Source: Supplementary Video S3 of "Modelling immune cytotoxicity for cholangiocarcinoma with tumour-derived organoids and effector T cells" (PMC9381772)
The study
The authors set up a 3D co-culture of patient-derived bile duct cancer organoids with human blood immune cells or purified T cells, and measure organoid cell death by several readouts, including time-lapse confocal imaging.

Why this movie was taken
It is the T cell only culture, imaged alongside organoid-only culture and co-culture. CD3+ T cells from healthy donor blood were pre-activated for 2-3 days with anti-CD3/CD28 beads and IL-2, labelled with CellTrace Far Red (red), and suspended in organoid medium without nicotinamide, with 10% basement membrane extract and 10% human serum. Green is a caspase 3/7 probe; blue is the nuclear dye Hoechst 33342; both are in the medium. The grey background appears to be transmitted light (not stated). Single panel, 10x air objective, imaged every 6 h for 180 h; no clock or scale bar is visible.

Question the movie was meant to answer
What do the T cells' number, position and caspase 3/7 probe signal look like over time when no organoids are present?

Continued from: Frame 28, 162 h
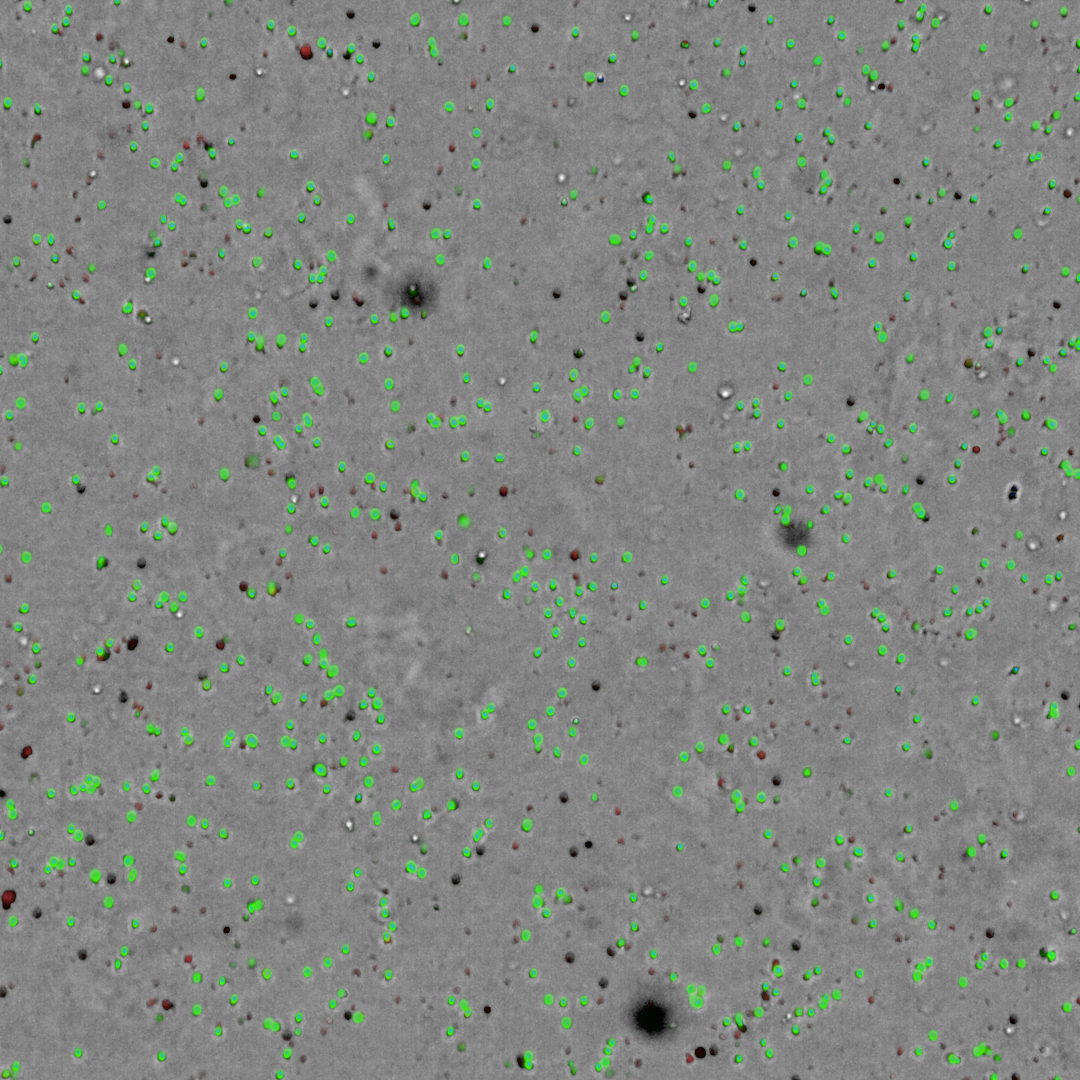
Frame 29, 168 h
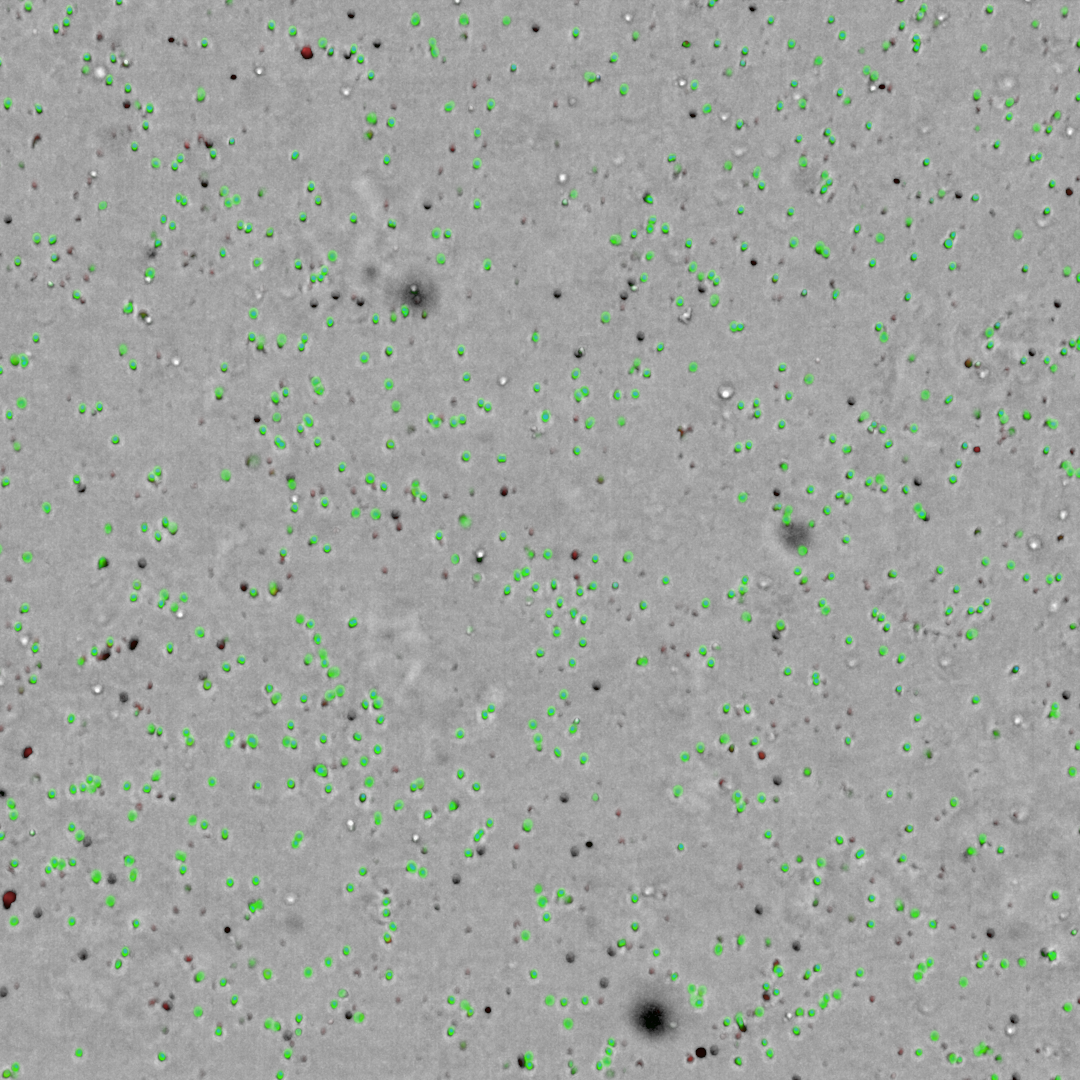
The T cell culture is still a settled field of apoptotic corpses, and this interval supports reading the 162 h surge as an imaging or display change. Caspase 3/7 signal becomes paler and tighter in nearly all bodies together, the faint CellTrace in small bodies recedes, and the transmitted light brightens again, while the corpses keep their neighbours apart from a slight shared drift. Real caspase activation would not reverse across the whole population in one step, so neither the rise nor this fall measures death.

At least one probable survivor is still mobile: the dark, bright-rimmed, caspase-negative cell seen at 162 h has left its site, although loss of focus or detachment is possible. No conspicuous elongated Hoechst-bright cell clearly replaces it, consistent with very few crawling cells remaining. The largest CellTrace-positive bodies stay fixed, and corpse clearance, T cell clustering and expansion remain absent.

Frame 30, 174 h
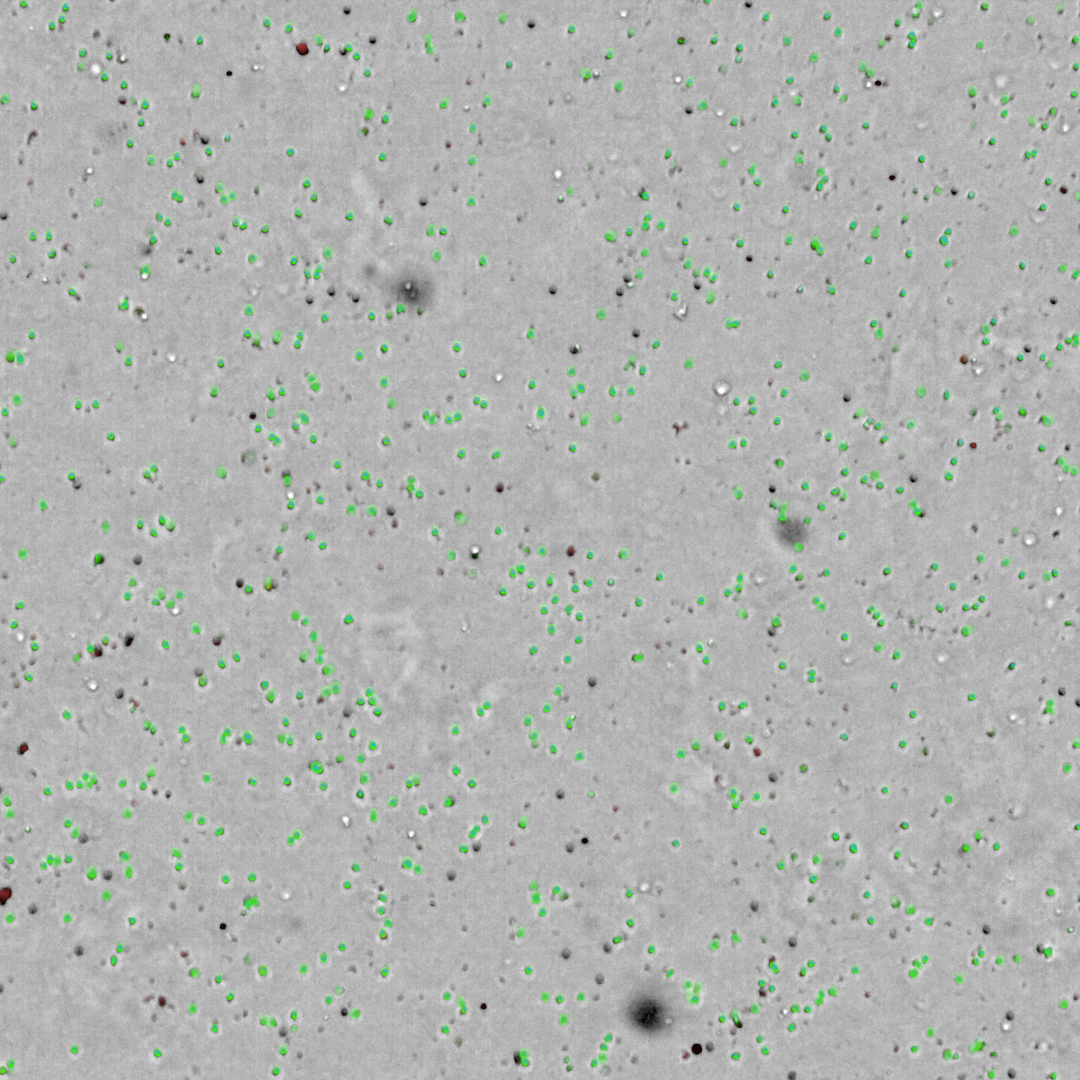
The T cell culture has essentially come to rest: it is a field of persistent apoptotic corpses in which I can identify no clearly crawling survivor. After a small shared drift, caspase 3/7-positive bodies keep their neighbours in nearly every row, pair and cluster from 168 to 174 h, including the column of four. That argues against active pushing as well as a new death wave. Probe signal looks slightly paler and tighter across the population as the transmitted light brightens again, so this is not a fall in apoptosis.

No elongated, Hoechst-bright, caspase-negative cell stands out, so the motile minority has probably died, detached or become quiescent without survival cytokine, although a few resting or out-of-focus cells could remain. The largest CellTrace-positive bodies are fixed, as expected of dead cells or aggregates. With no evident phagocytes at work, corpses are not visibly cleared, and caspase signal remains a cumulative record of earlier death.

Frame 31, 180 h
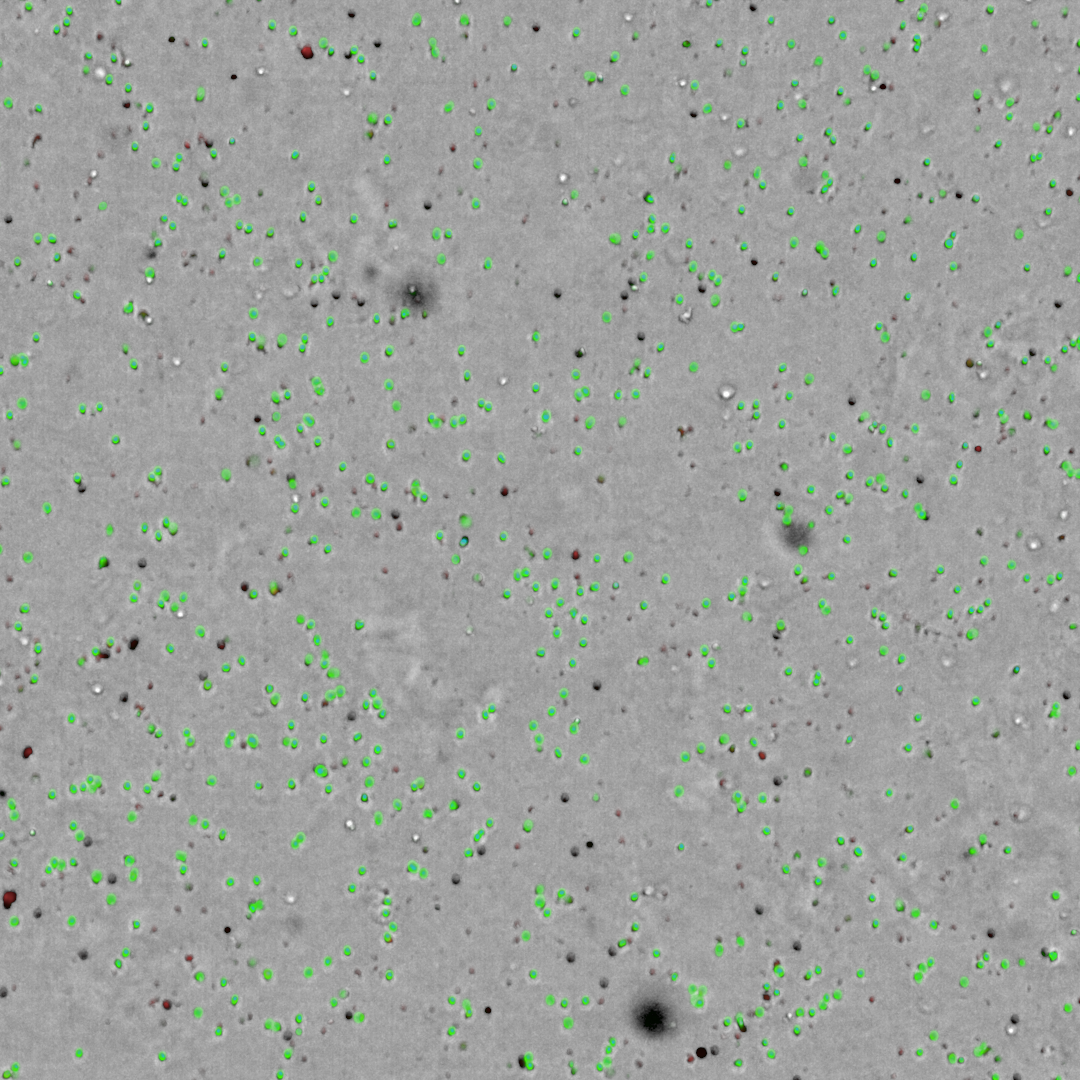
The T cell culture ends as a settled field of apoptotic corpses, but at least one cell may still be alive. In the middle of the culture, a bright-rimmed body that had not moved since about 138 h has left its place by 180 h. A dark-edged, Hoechst-bright cell with weaker caspase signal now lies two to three cell diameters away, close to corpses that stayed put. This is probably the same cell, a resting survivor that moved late, although settling into focus is possible. Its dye pattern would also fit a cell that is beginning to die. My 174 h suggestion that crawling had stopped may therefore have been premature.

Nearly all other caspase 3/7-positive bodies keep their neighbours after the shared drift. Their slightly fuller signal, and the more visible CellTrace, accompany dimmer transmitted light, so neither shows new death.

Over 180 h, these target-free T cells died individually, mostly by 54-60 h, without evident expansion or clustering. In the study's co-culture movie, T cells away from the organoids turn caspase-positive on nearly the same schedule. High caspase signal in co-culture therefore includes substantial T cell death, and must be separated from organoid killing.

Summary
These T cells, activated and then cultured without a tumour target, mostly died by apoptosis, probably because bead and IL-2 support faded; in human effector CD8+ T cells, IL-2 withdrawal causes death within 2-3 days (PMC5447130). At 0 h they were dispersed, CellTrace-positive and almost free of caspase 3/7 signal. About a tenth were positive by 6 h, twice as many by 12 h and over half by 36 h, when large probable blasts were also affected. Most of the death signal was in place by 54-60 h, with a near plateau by 84 h. The scattered pattern fits each cell dying on its own schedule, although killing between T cells is not excluded. Early positives were no smaller than other small cells but had lost CellTrace; leakage probably contributed, and label also faded in caspase-negative cells, so dye loss or bleaching did too. Corpses accumulated, so caspase signal became a record of past death. A small motile minority, mostly caspase-negative with little CellTrace, kept changing place, thinned out by about 144 h and was barely detectable at the end. While these cells were common, 15-30% of corpses shifted in each 6 h step; as they vanished, this fell to a few per cent. Population-wide brightening at 90 h and the signal swings from 162 h tracked transmitted-light brightness. Matching steps at 90 and 162 h in the co-culture movie make an imaging cause likely.

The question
The movie answers this partly. For position, cells stay dispersed from 0 to 180 h without large T cell clusters, but living cells and corpses are rearranged locally until about 90-100 h, and the field is nearly fixed only from about 130 h. For caspase 3/7, the time course is clear: about 10 positives at 0 h, 90-100 at 6 h, 170-200 at 12 h, 400-470 at 36 h, about 570 at 60 h and 600-650 from 84 h on, by approximate automated counts. Number is least certain. Detectable labelled bodies fall from about 800 to 640 by 36 h and then stay level, so no expansion is evident, but living cells fall sharply while corpses remain, and CellTrace loss by 60 h prevents counting T cells by label. This movie is one field. The co-culture movie adds that caspase-positive T cells away from organoids follow nearly the same time course, while dense caspase-positive clusters form around the organoids.

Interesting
First, most elongated motile survivors carry little CellTrace. One blast could be followed as it dimmed without dividing and then polarised at 42 h, and another CellTrace-positive cell moved among corpses before dying between 108 and 120 h. Some survivors are therefore probably T cells that lost dye; contaminating myeloid cells remain possible for the rest. Staining for CD3 and CD14, with imaging every few minutes, would test this.

Second, the order of dyes changed with time. Most stationary cells that became caspase-positive from 6 to 12 h had been CellTrace-positive without strong Hoechst, whereas about two-thirds of those from 18 to 60 h were Hoechst-dominated first. Membrane damage may precede visible caspase activity in later deaths, the probe may accumulate slowly in dead cells, or repeated illumination may convert some Hoechst to a green emitter, as shown under strong near-UV light (PMC6392149). A caspase inhibitor, annexin V, an impermeant DNA dye and a Hoechst-only control would separate these.

Third, corpses accumulated for days without visible clearance but did not lie still, and their movement fell in step with the loss of motile cells. Passing cells probably push them through the soft matrix, with no effective phagocytes to clear them. The rearrangement is clear; pushing is moderately likely, because the gel may also have stiffened or settled. Adding macrophages would test clearance, and matrix-embedded beads with faster imaging would separate pushing from gel movement.

